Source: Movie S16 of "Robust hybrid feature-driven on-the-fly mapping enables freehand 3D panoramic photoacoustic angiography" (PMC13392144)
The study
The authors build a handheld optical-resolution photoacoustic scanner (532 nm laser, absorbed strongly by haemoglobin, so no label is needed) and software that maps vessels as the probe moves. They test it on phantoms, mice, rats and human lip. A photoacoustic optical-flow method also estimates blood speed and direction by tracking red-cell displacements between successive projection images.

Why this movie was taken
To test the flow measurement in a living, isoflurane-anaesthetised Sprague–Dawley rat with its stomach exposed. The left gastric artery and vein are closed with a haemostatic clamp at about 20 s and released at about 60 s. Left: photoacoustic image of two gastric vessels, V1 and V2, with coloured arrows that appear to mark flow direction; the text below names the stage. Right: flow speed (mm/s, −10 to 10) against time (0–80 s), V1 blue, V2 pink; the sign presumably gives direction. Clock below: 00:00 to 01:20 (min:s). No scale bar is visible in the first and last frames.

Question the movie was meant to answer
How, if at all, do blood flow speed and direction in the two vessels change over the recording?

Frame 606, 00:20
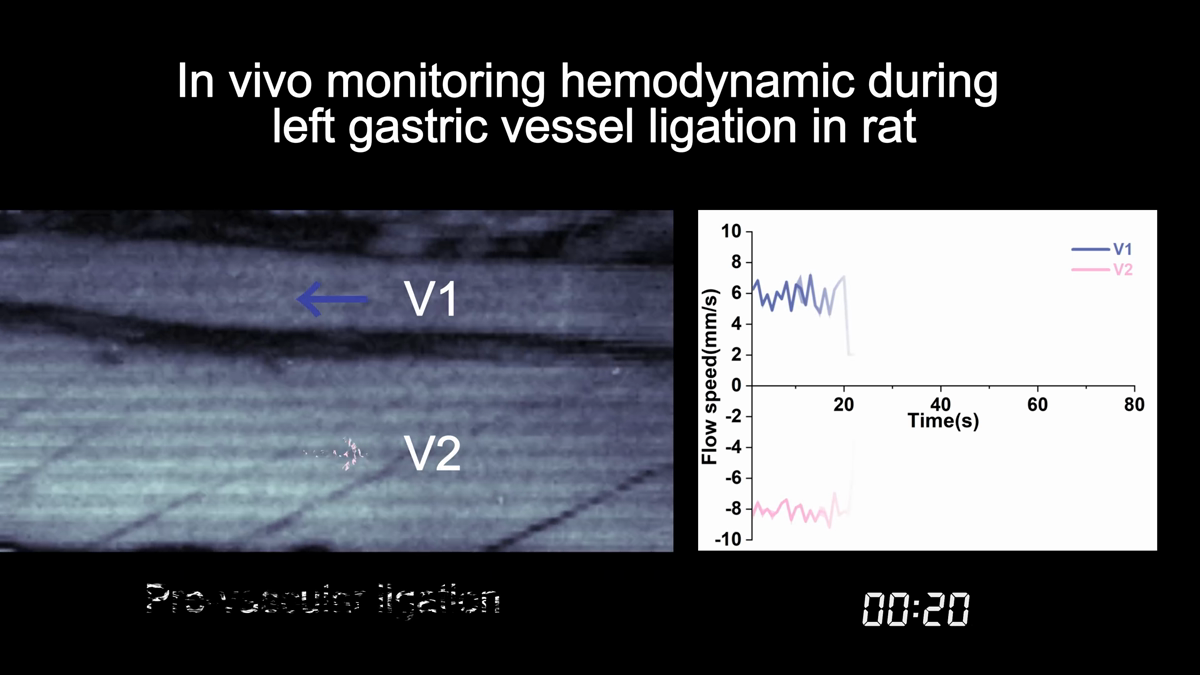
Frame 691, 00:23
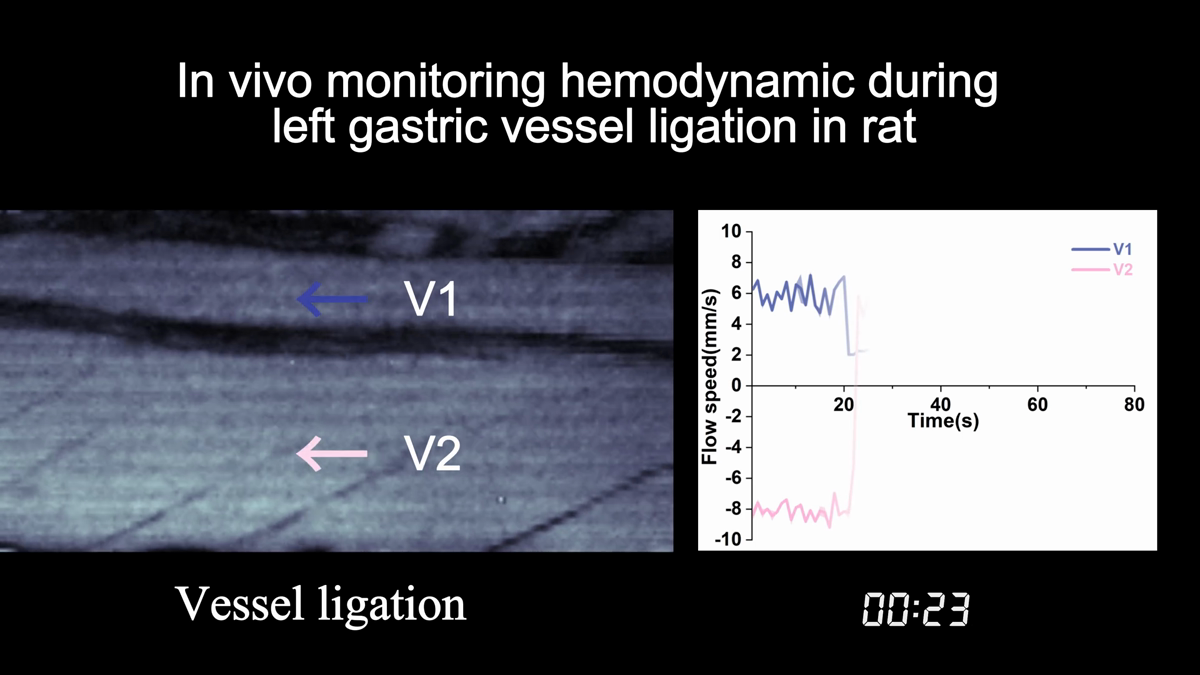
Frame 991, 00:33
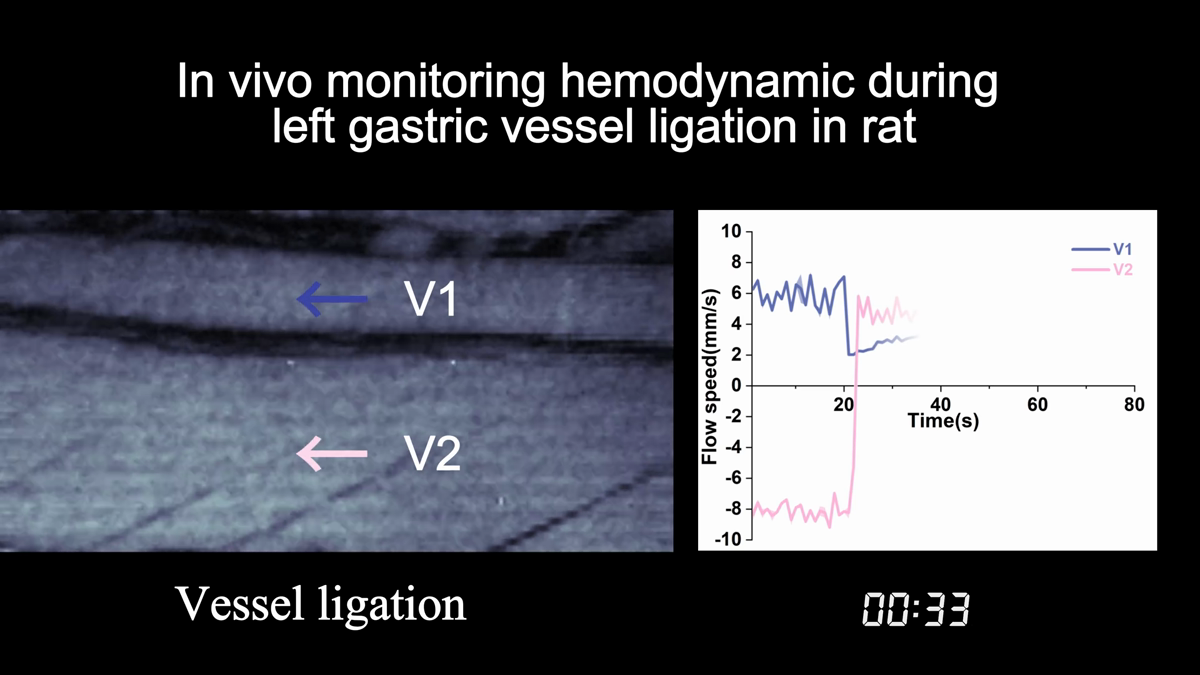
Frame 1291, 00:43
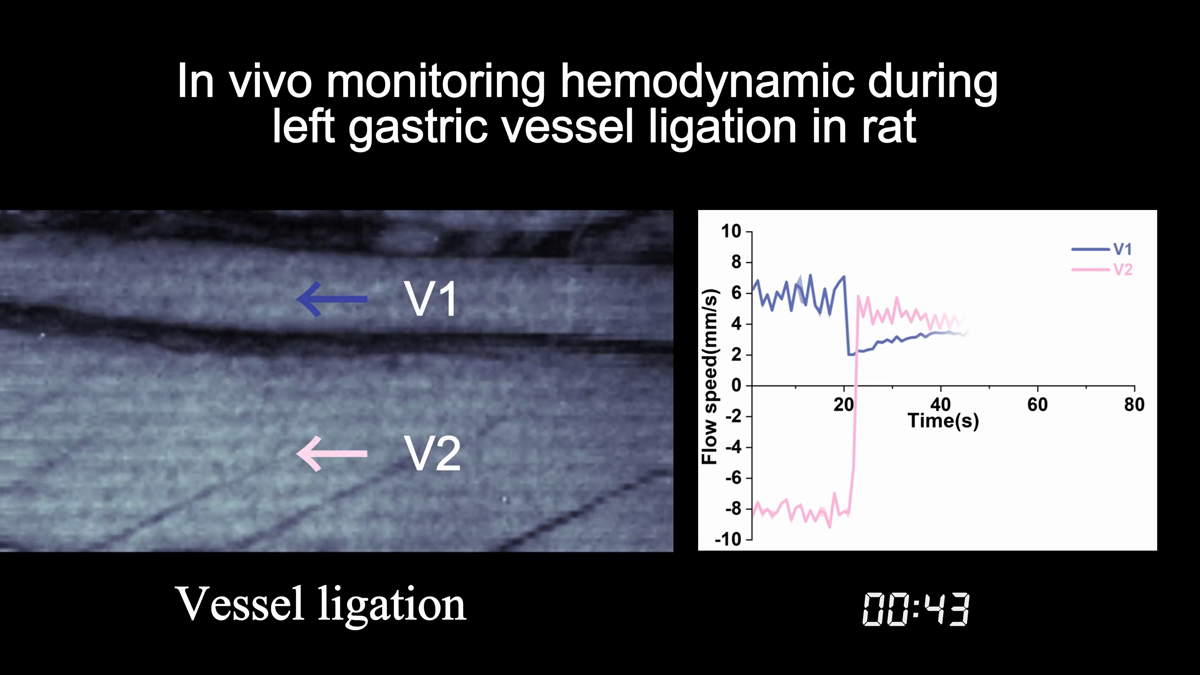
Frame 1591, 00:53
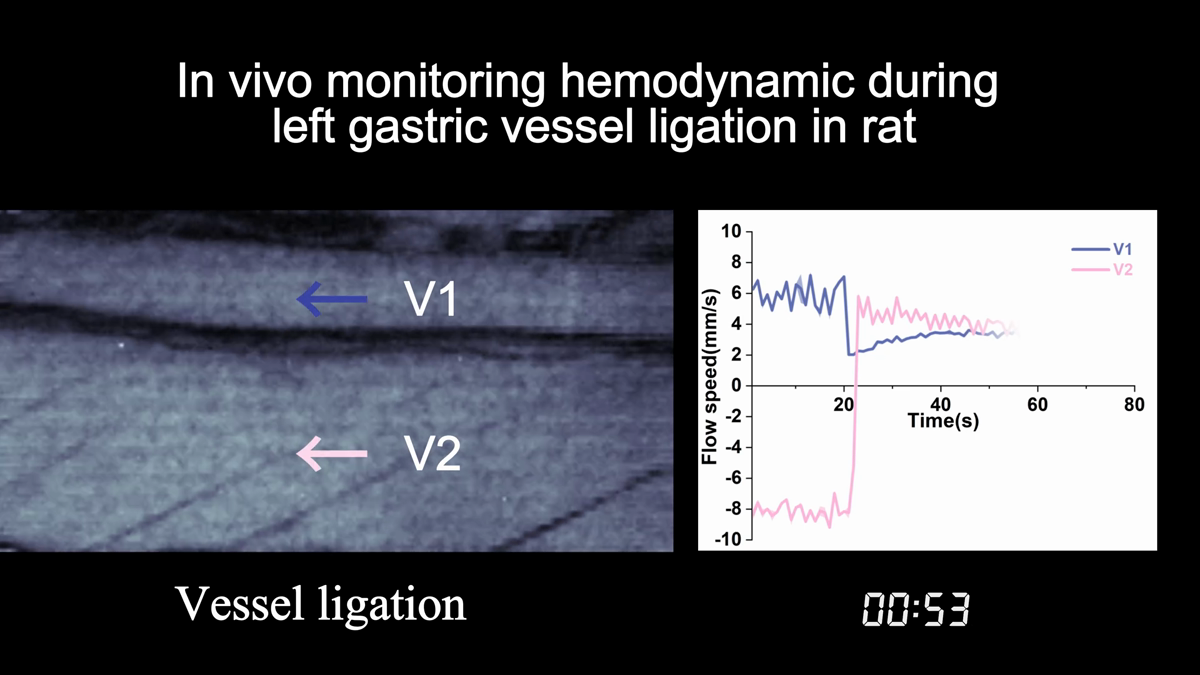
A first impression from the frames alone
After clamping, both vessels carry blood in the same direction for more than 30 s, with no return path in view. Frames: V2 turns near 00:19-00:20 and then streams with V1 until about 00:57, and dimmer blood enters from V2's former outflow end. That entering blood shows a true reversal, because unlike tracked speckle a brightness front cannot easily alias. Knowledge: a fully blocked artery-vein pair should stall, and sustained one-way flow needs an inlet and an outlet. Inference: a connected branch between the clamp and the view must feed V2. If the clamp lies at the usual root of the pedicle, both vessels are being supplied from the clamped side, which simple occlusion does not explain. Candidates are a venous side branch, an arteriovenous connection, incomplete closure, or the opposite identity: V2 could be an artery filling backward through the lesser-curvature arcade.

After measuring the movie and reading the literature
Clamped stomach vessel runs backward beside its partner
In one rat, when the artery and vein feeding part of the stomach were clamped, blood in the larger imaged vessel really did run backward alongside its neighbour for about 37 seconds, as the authors themselves report and explain by side routes; the images also show a short halt around clamp release that their speed graph lacks.

The question was whether V2 truly turns round when the left gastric artery and vein are clamped, and whether shared one-way flow needs a special explanation. What cannot be tested here comes first: which vessel is artery or vein, where the clamp lies, which branches connect them, and whether it repeats. This is one rat and one recording.

The reversal is real. In 11 of 11 independent clamp windows, texture moves leftward in V1 and in both bands of V2, above a time-shuffled null, while dark gap and tissue controls stay at the 2-3 px floor. Displacement grows with time lag and streaks can be followed by eye. Before and after the clamp V2 moves rightward in every independent window (6 of 6, 5 of 5), although that flow is fast and weakly tracked: in V2's lower band only 4 of 6 and 2 of 5 windows pass the null, fewer before the clamp in its upper band. The dimmer front entering V2 is supportive but not decisive: two row bands show it moving right to left, a third does so poorly, and its right half coincides with a burst of bright dots.

The paper reports this. Its text describes V2's reversal and credits venous collaterals, and Fig. 7g-h shows both vessels running the same way. Fig. 7f sketches branches beyond the clamp. With such tributaries, a vein closed at its trunk can drain backward to another outlet (inference); a similar reversible reversal is described in mouse skin. The reader's deduction that a branch feeds V2 is close to the authors' view, but no branch is seen.

One rival is stronger than the reader allowed. Taken literally, clock and scale bar give speeds 20-50 times below the plotted axis. If clock and scale are right, V2's blood moved only millimetres, which stored blood might supply; if the axis is right, storage is excluded. Directions and relative changes are unaffected.

The graph also omits a halt. V2 slows from about frame 1600 and has no clear motion after about 1716; V1 still moves left to about 1745, then loses coherent motion until about 1840. The plotted traces stay near 4 mm/s to 60 s. A dot burst like that at clamping marks this time, so clip handling is the likely cause. Hints that V1 briefly backed up or drained into a side branch are close to the control floor and remain a possibility only.

In short: confirmed, already in the paper, ordinary in kind; the mechanism is inferred, and the additions are a measurement caveat and one brief unplotted halt.

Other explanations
1. Stored blood draining from the stump (about 13%). For: on the movie clock and scale bar, backward travel is only about 2.5-8 mm (my arithmetic: 8.5-12.5 px per step, about 220 steps, 1.35-3 um/px), so through-flow is not strictly required; V2 slows late. Against: V2 lower holds -7 to -9 through most of the clamp and V1 speeds up (-5 to about -9 or -11). If the plotted mm/s are right, the travel is too long for storage. Not separable here.
2. V2 an artery back-filled through the arcade (about 8%). For: vessel identity untested. Against: arcade backfill should bring blood toward the clamp; V2's blood comes from the side the figure's clamp is on.
3. Incomplete closure or an arteriovenous link (about 10%). For: V1 keeps flowing from the clamp side. Against: a leak alone would not reverse a vein; no link is seen.
4. Aliasing, compression or probe motion (about 2%). Against: lag scaling, shuffled null, non-vessel control at the floor, opposite directions in the two vessels before and after.
About 2% other. The reader's statement that occlusion cannot explain shared direction holds only for an isolated, unbranched pair.

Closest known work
PMC13392144 (opened): the source; same reversal, same shared direction, collateral explanation. Left as new: only pixel-level confirmation, the halt, and the scale mismatch.
PMC11021487 (opened, passages), nearest other paper: mouse dorsal skin; after ablation, flow rerouted through vein #8 reverses it, and it returns to normal on reconnection; artery 6 also reverses. Same: reversible reversal after a neighbouring vessel is blocked. Differs: skin, ablation, days, and not a clamped gastric pair.
PMC5814835 and PMC7011434 (opened): human stomach needs a preserved draining vein to avoid congestion; flow direction not measured in the passages read.
PMC3056627 (not opened; abstract): left gastric vein Doppler in cirrhosis. PMC8229949 (not opened): collateral pathways after rat mesenteric artery occlusion.

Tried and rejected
First correlation script returned nothing. A fixed-background variant locked to zero in V2 lower and was not used for it. Looped frames: none found; highest non-adjacent correlation 0.91, among baseline frames. Peaks at 0.47 and 2.0 Hz sit at or near simple fractions of the sampling rate and were not read as breathing or pulse. A release front in V2 was not resolved (rho 0.12-0.37). A dark front crossing V1 leftward after release (rho -0.90) is the positive control. My earlier wording that V1 clearly slowed before frame 1745 and that its halves clearly converged was cut back after a check.

